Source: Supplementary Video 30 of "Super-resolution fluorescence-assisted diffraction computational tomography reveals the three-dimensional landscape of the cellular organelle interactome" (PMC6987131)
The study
The authors build a microscope that combines label-free 3D optical diffraction tomography (ODT), which maps refractive index, with 2D super-resolution fluorescence imaging (Hessian SIM), and use it to watch organelles in living cells.

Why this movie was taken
Supplementary Videos 28-31 go with a supplementary figure comparing different types of ageing human mesenchymal stem cells (hMSCs). The text available does not say which hMSC type or genotype this video shows. The cell is unlabelled and only the ODT channel is shown, as a single grey-scale panel. Grey level is the refractive-index difference (Δn, bar from -0.013 to 0.027): brighter means higher index, darker means lower. The printed clock runs from 00:00 to 08:10, read as min:s; 50 frames, about 10 s apart (listed as about 3 s acquisition plus 7 s wait). Scale bar 5 µm.

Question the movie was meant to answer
What structures can be seen in this hMSC without labels, how are they distributed, how do they behave over time, and how does the cell compare with other hMSC types?

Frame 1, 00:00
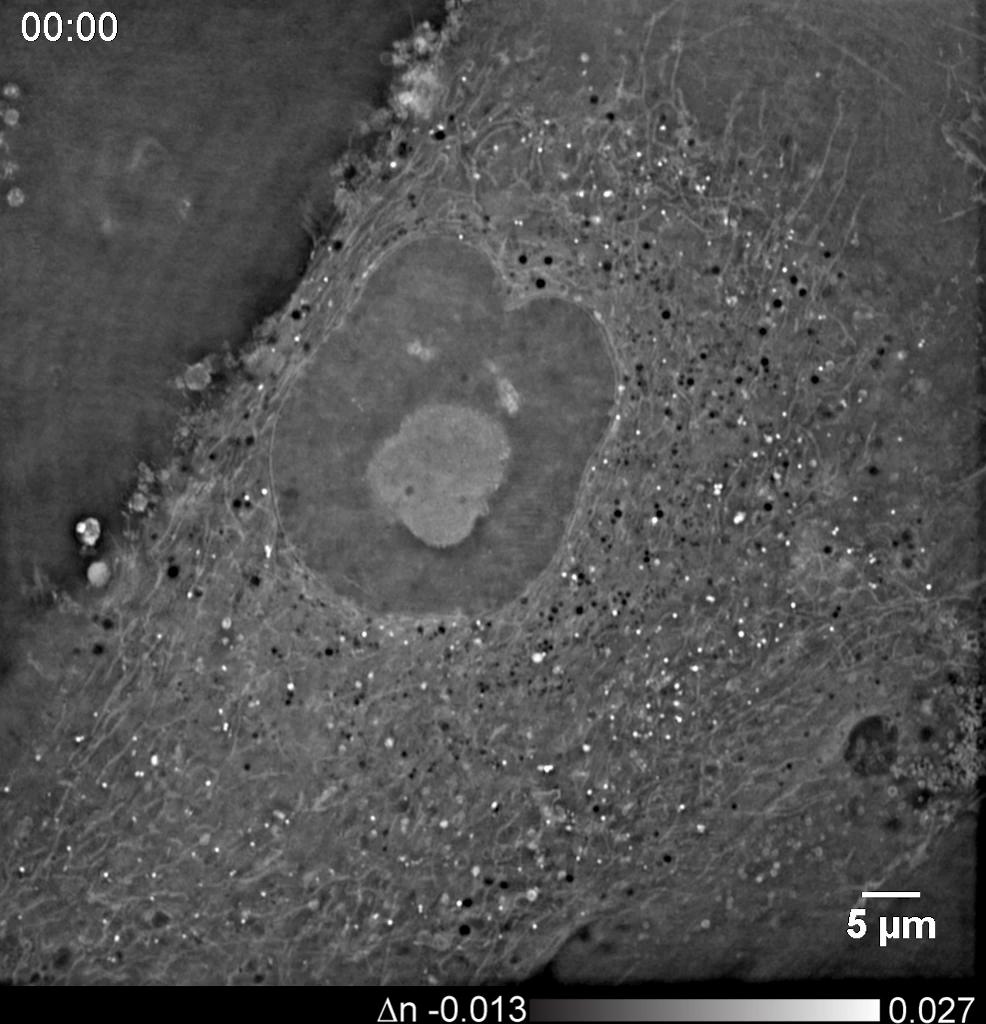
This is a living, unlabelled human mesenchymal stem cell, an adherent stromal cell that can form bone, cartilage or fat and that loses proliferative capacity as it ages. Contrast comes from how densely each compartment packs protein and lipid. The nucleus, about 30 µm across, has a thin envelope with a deep notch and holds one large, lobed nucleolus, roughly 12 µm wide. Its ribosome-building proteins and RNA raise its index above the nucleoplasm, and small darker cavities lie within it. Two smaller dense bodies nearby could be minor nucleoli, condensed chromatin or envelope folds.

Thread-like organelles, mostly mitochondria by their shape, run alongside the nucleus and out into the spread cytoplasm. The compact bright granules are probably lipid droplets, perhaps with some dense lysosomes. Round, low-index bodies crowd the cytoplasm around the nucleus, especially beside the notched flank; they resemble the watery dark vacuole bodies described in this study. Rounded bodies along the free edge may be blebs or shed membrane.

The cell is well spread, with its nuclear envelope intact, so it is in interphase. Enlarged nuclei and fused nucleoli accompany senescence in other work, but one cell of unstated type cannot establish that. The time-lapse will test which organelles move, and how.

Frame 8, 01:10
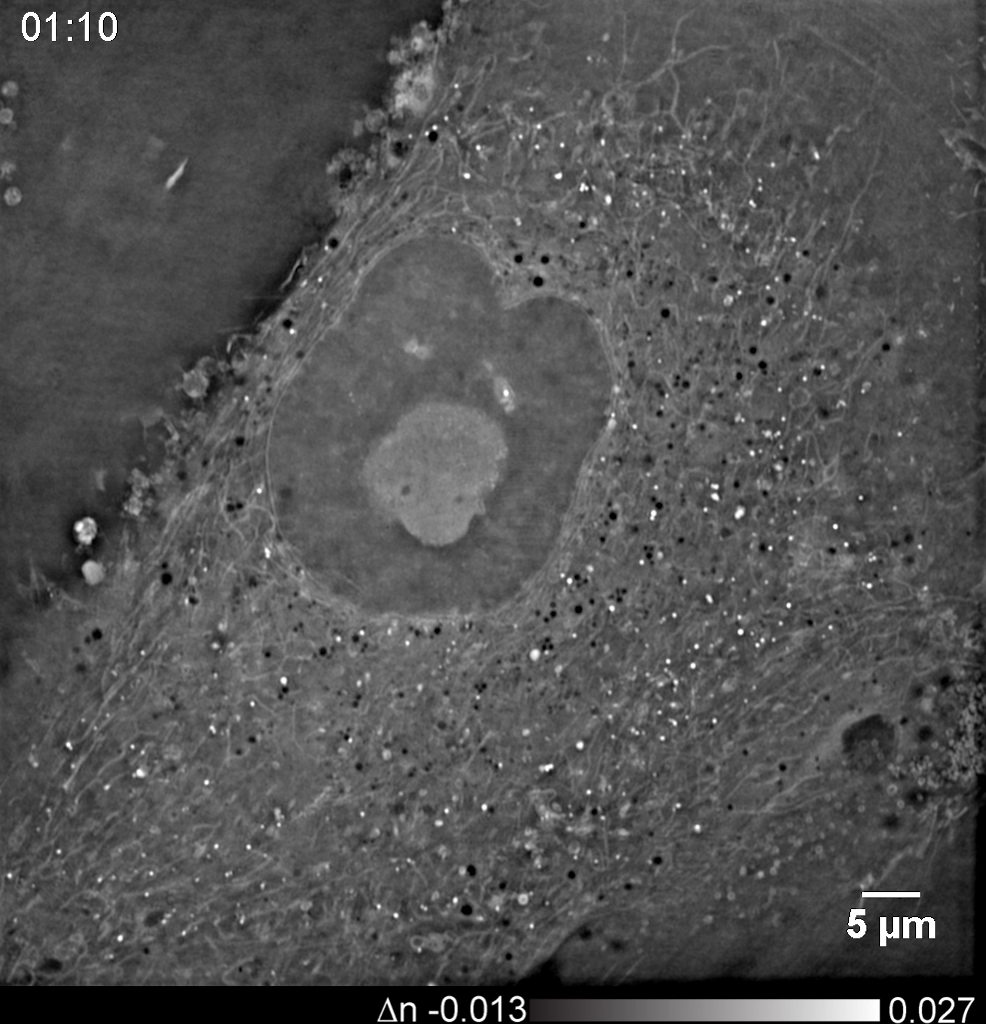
The cytoplasm remodels within about a minute while the nucleus stays mechanically and structurally steady. The notch, the lobed nucleolus and its dark cavities persist, apart from a shift of about 0.3 µm shared with the outside bodies, which is mostly drift. Around them, many bright granules and low-index vacuoles change neighbours. The vacuole group toward the lower cell edge rearranges, whereas the trio in the nuclear notch holds its position, suggesting that local crowding or tethering limits some vacuoles. In the strip between nucleus and free edge, an isolated vacuole creeps about 1 µm along the threads, away from the notched end, and several smaller bodies go the same way. In other cells, microtubule motors and cytoplasmic jostling produce such mixed motion; crowded vacuoles elsewhere cannot be followed securely at 10 s spacing.

The thread-like organelles bend and re-lay themselves, and longer, branching threads become conspicuous in the outer cytoplasm beyond the notch and along the flank below the nucleus. This fits mobile mitochondria, but a slight focus change could also reveal threads, and could explain the sharper dense spot in the nucleus, so I would not call it mitochondrial growth or fusion. The bodies along the free edge mostly stay attached, with local reshaping, so the margin is active without advancing.

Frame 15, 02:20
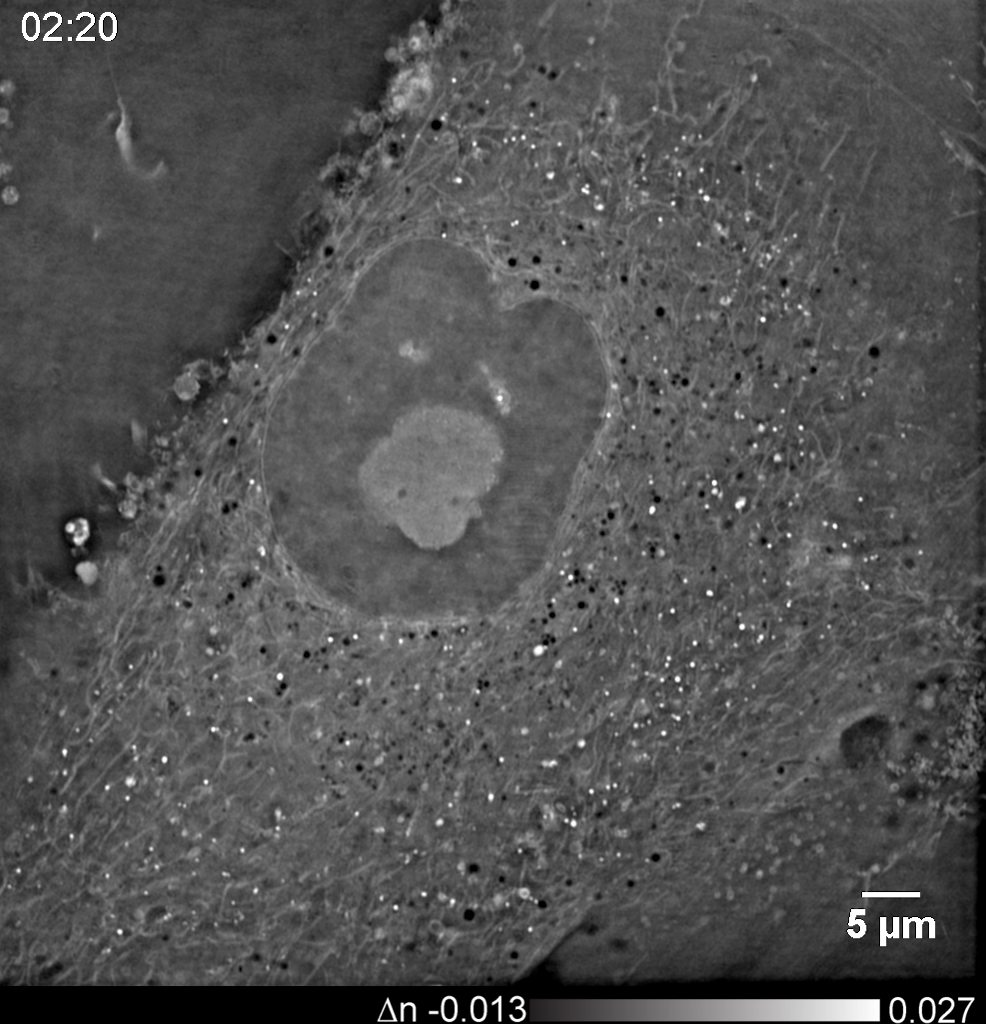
A low-index vacuole travels along the narrow cytoplasmic strip between nucleus and free edge, parallel to the threads packed there and away from the notched end. It gains about 1.4 µm on the nucleus in 70 s, mostly during the first 50 s, then stalls. Several neighbouring vacuoles creep the same way by 0.4–1.1 µm, and the nucleus itself shifts about 0.4 µm along the flank, so slow movement of the whole flank probably carries part of the distance and this vacuole outruns it. Its average speed is far below typical motor runs in other cells, so a motor working against crowding, or passive displacement by shifting neighbours, are both possible.

The trio in the nuclear notch again keeps its arrangement, supporting local confinement. A close vacuole pair appears in the outer cytoplasm beyond the notch, either by moving in or entering focus. Threads there re-lay again and some curl, without clear net growth. Fine spikes flicker along the free edge without a resolvable advance, and the nucleus and nucleolus keep their shape.

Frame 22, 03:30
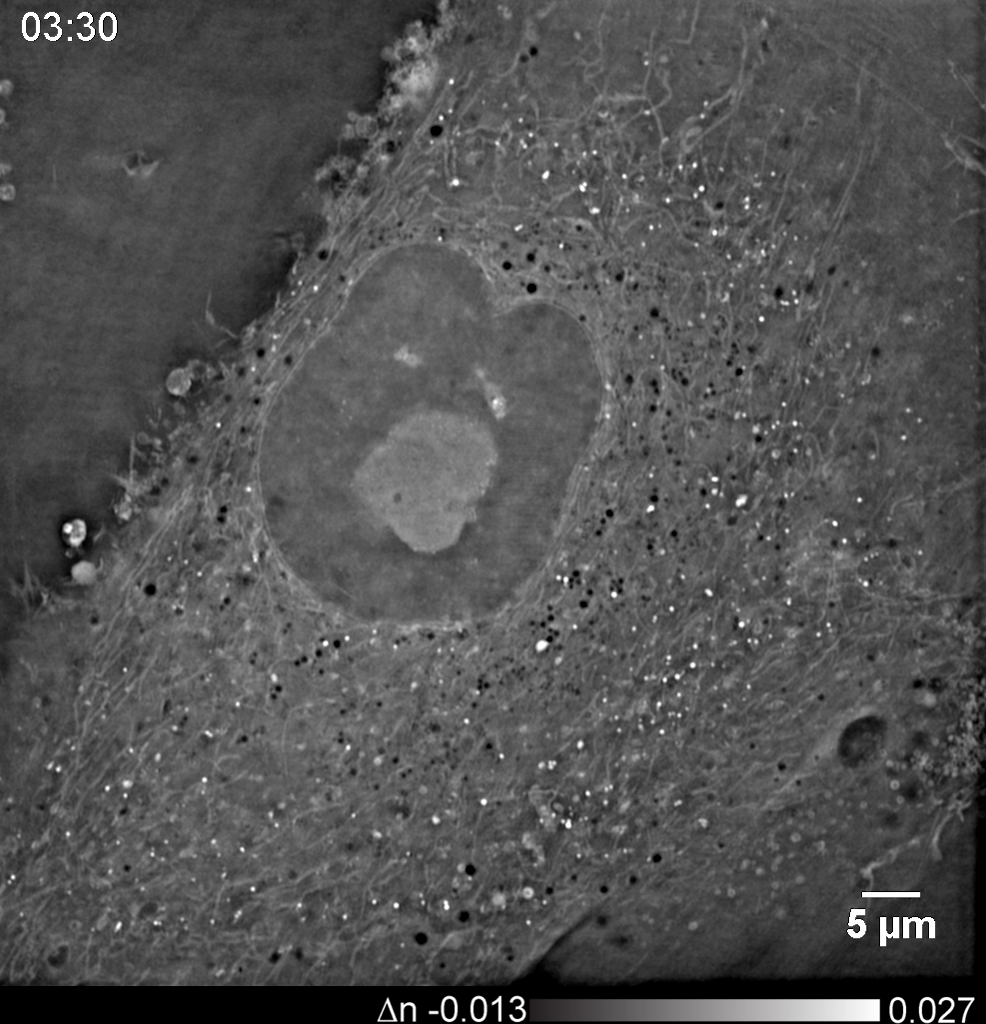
The cell's free edge carries thin, mobile processes while its body shifts outward by only about 0.1–0.3 µm, too little in one interval to separate from drift. Beside the upper flank of the nucleus a very fine process, first visible around 03:10, becomes a kinked spike a few micrometres long by 03:30. It looks like a filopodium, normally built from bundled actin, though a retraction fibre or a membrane thread swinging into focus would look similar.

In the strip between nucleus and edge, a large vacuole creeps along the threads, away from the notched end, gaining about 1 µm on the nucleus and slightly outpacing its smaller neighbour. The nucleus moves the same way by about 0.6 µm, so nucleus and strip are travelling together at different speeds. The trio in the notch stays together, so mobility still depends on location. Beyond the notch, long, branched threads stand out more clearly, consistent with a rearranging mitochondrial network.

The nucleus and nucleolus keep their shape, but from about 02:50 one of two nucleolar cavities fades while the other persists. A small focus shift probably explains this, and may also make the threads more conspicuous, so neither change shows remodelling by itself.

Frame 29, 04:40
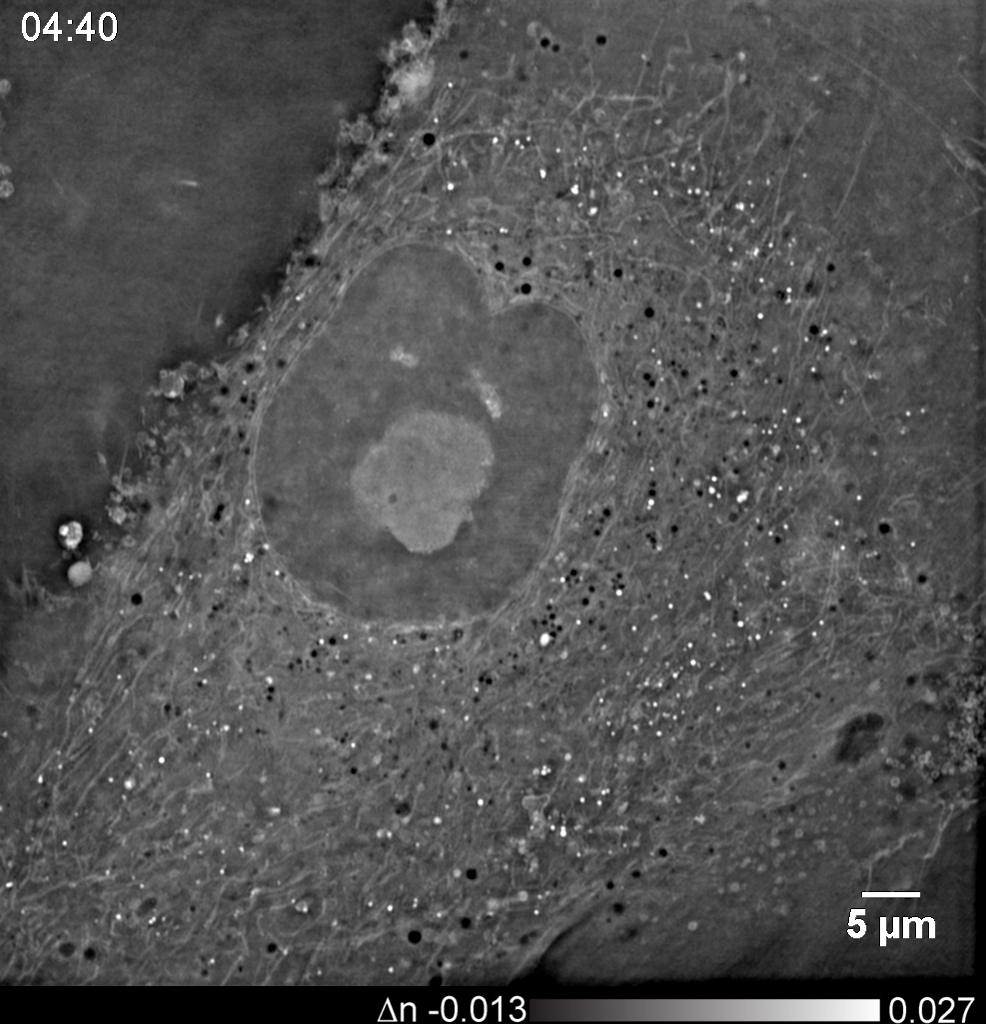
The cell's free edge keeps fluctuating and shifts outward by about 0.3 µm, and I would now weaken the filopodium reading. The kinked spike is mostly gone by 03:40, fast for a micrometres-long filopodium to retract. A curved sliver then appears farther down, off the edge, is sharpest at 04:00–04:10, and blurs away by 04:40. Loose membrane threads or retraction fibres waving through focus fit better.

Between nucleus and edge, several vacuoles creep the same way along the threads. The fastest two cover about 1.5 and 2 µm, others 0.4–0.8 µm, while one nearer the nucleus lags at about 0.2 µm, like the nucleus itself. Slow, sheared cytoplasmic flow would do this, though motors on parallel tracks could look the same. The notch trio again stays put. More vacuoles appear in the outer cytoplasm, by moving or entering focus.

On the opposite flank, a large low-index body loses its smooth oval outline and becomes irregular. It has also been shrinking since the start, from roughly 21 to 14 µm² in this plane. It may be a vacuole losing volume or a closing membrane recess, but part of it leaving the focal plane could contribute. Nucleus and nucleolus are otherwise unchanged.

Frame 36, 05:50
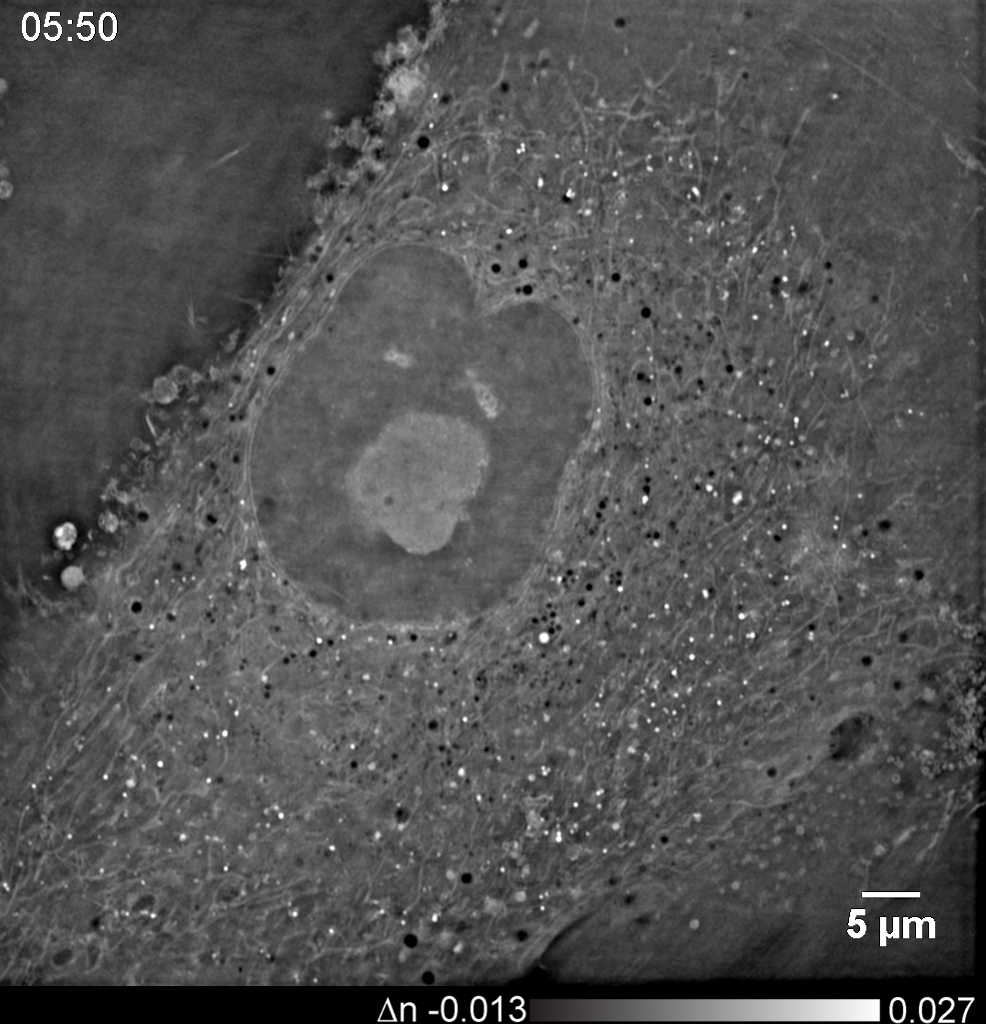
The cell keeps moving its organelles unevenly, with slow and fast vacuoles sharing the same cytoplasm. In the strip beside the nucleus, most low-index bodies creep along the threads, away from the notched end, by about 0.7 µm, with the leaders covering 1.1–1.4 µm, against 0.3 µm for the nucleus. The cluster beneath the nucleus hardly moves. Beside the lower free edge, an isolated vacuole holds position until 05:40, then appears a little over 1 µm farther along the thread direction at 05:50. A step that brief fits intermittent motor pulling or sudden release from crowding, on top of the slower shared creep, though one step cannot separate them. The notch trio remains grouped, but one member shifts about half a micrometre and a smaller vacuole lies beside it, so confinement is loose rather than rigid.

The large low-index body on the opposite flank is still about 4 µm across but goes on shrinking slowly, so a vacuole losing volume, a closing recess or gradual loss of focus all remain possible. Fine threads still flicker off the free edge, which by now lies about 1.2 µm outside its starting line, while a fibre at the far side and the lower margin have moved less than 0.4 µm. The edge is therefore advancing slowly. Probable mitochondria re-lay without clear net growth, and the nucleus and nucleolus keep their shape.

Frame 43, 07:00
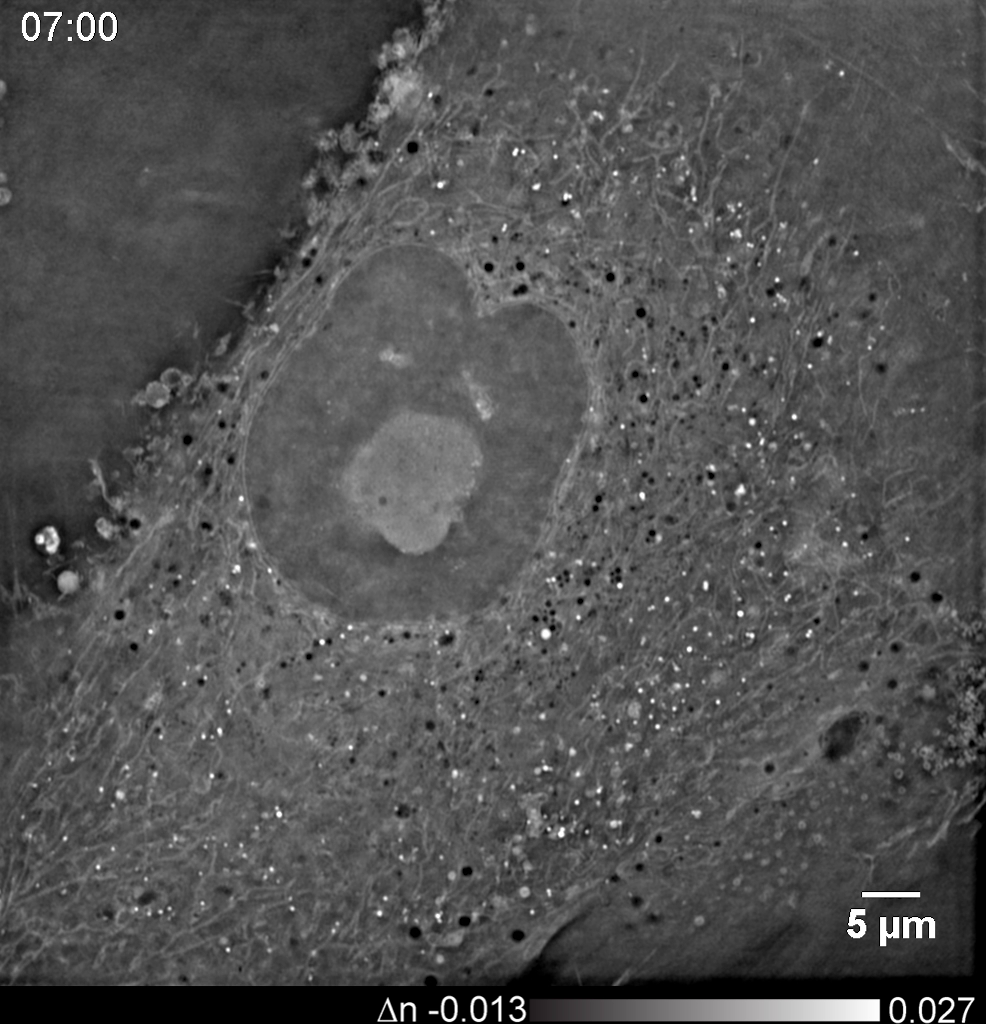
The cell now carries nearly all trackable vacuoles in one flank the same way. In the strip beside the free edge they creep along the thread bundle, away from the notched end, by about 0.6 µm on average, while the nucleus moves 0.3 µm. The fastest, a large vacuole that comes into clear view at 06:00, covers about 2 µm, mostly in the first 20 s, then slows. This shared direction favours slow cortical or cytoskeletal flow, although motors on parallel tracks would look alike. A vacuole near the lower cell margin shifts about 0.5 µm the opposite way and the notch trio barely moves, so any flow is local.

A dense body just off the free edge moves about 1 µm away from the cell relative to its smooth neighbour, so its attachment is probably loose. A fine thread there changes angle, then disappears, as a floating strand would. From about 06:30 a different process sharpens beside a bleb cluster on the lower free edge; by 07:00 it is a bent strand about 4 µm long that joins the cell, perhaps a membrane tether or retraction fibre lifting into focus.

The edge moves outward by another 0.3 µm or so. The nucleus and its nucleolus keep their shape, and the low-index body on the opposite flank persists, smaller than before.

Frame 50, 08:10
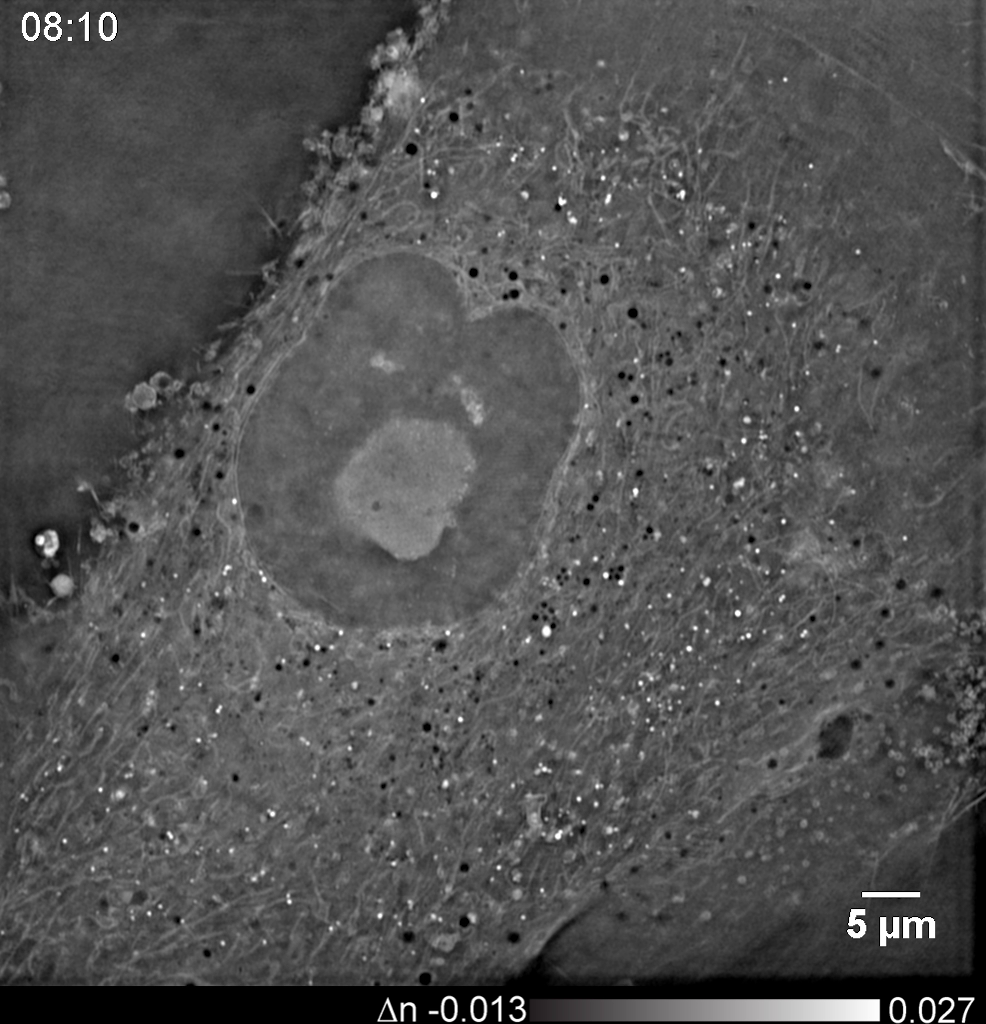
The nucleus and the cytoplasm along its free-edge flank creep together, while the lower cytoplasm stays put. The nucleus, with its nucleolus, envelope and dense bodies, shifts gradually by roughly 0.75 µm, mostly along the flank away from the notched end and only about 0.2 µm toward the edge, yet the vacuole cluster and dense granule beneath it barely move. The nucleus is therefore moving through the cell rather than being carried by drift, perhaps under uneven cytoskeletal tension or flow.

Beside the nucleus, three vacuoles travel a further 0.7–1.3 µm along the thread bundle relative to the nucleus, in the same direction as before. A neighbour nearer the edge hardly follows, so transport remains selective or the flow sheared. In the notch trio, one vacuole separates from its partner by about 0.7 µm, again showing loose confinement.

The bleb-like pair moves outward gradually, by about 1 µm, the strand on the lower edge stays attached with a dense tip, and fine spikes stand out near the upper flank from about 07:50. They could be filopodia or retraction fibres. The margin beneath them shifts outward by another 0.2–0.5 µm. Over eight minutes, organelles rearrange around a stable interphase nucleus, but hMSC type or age remains undetermined.

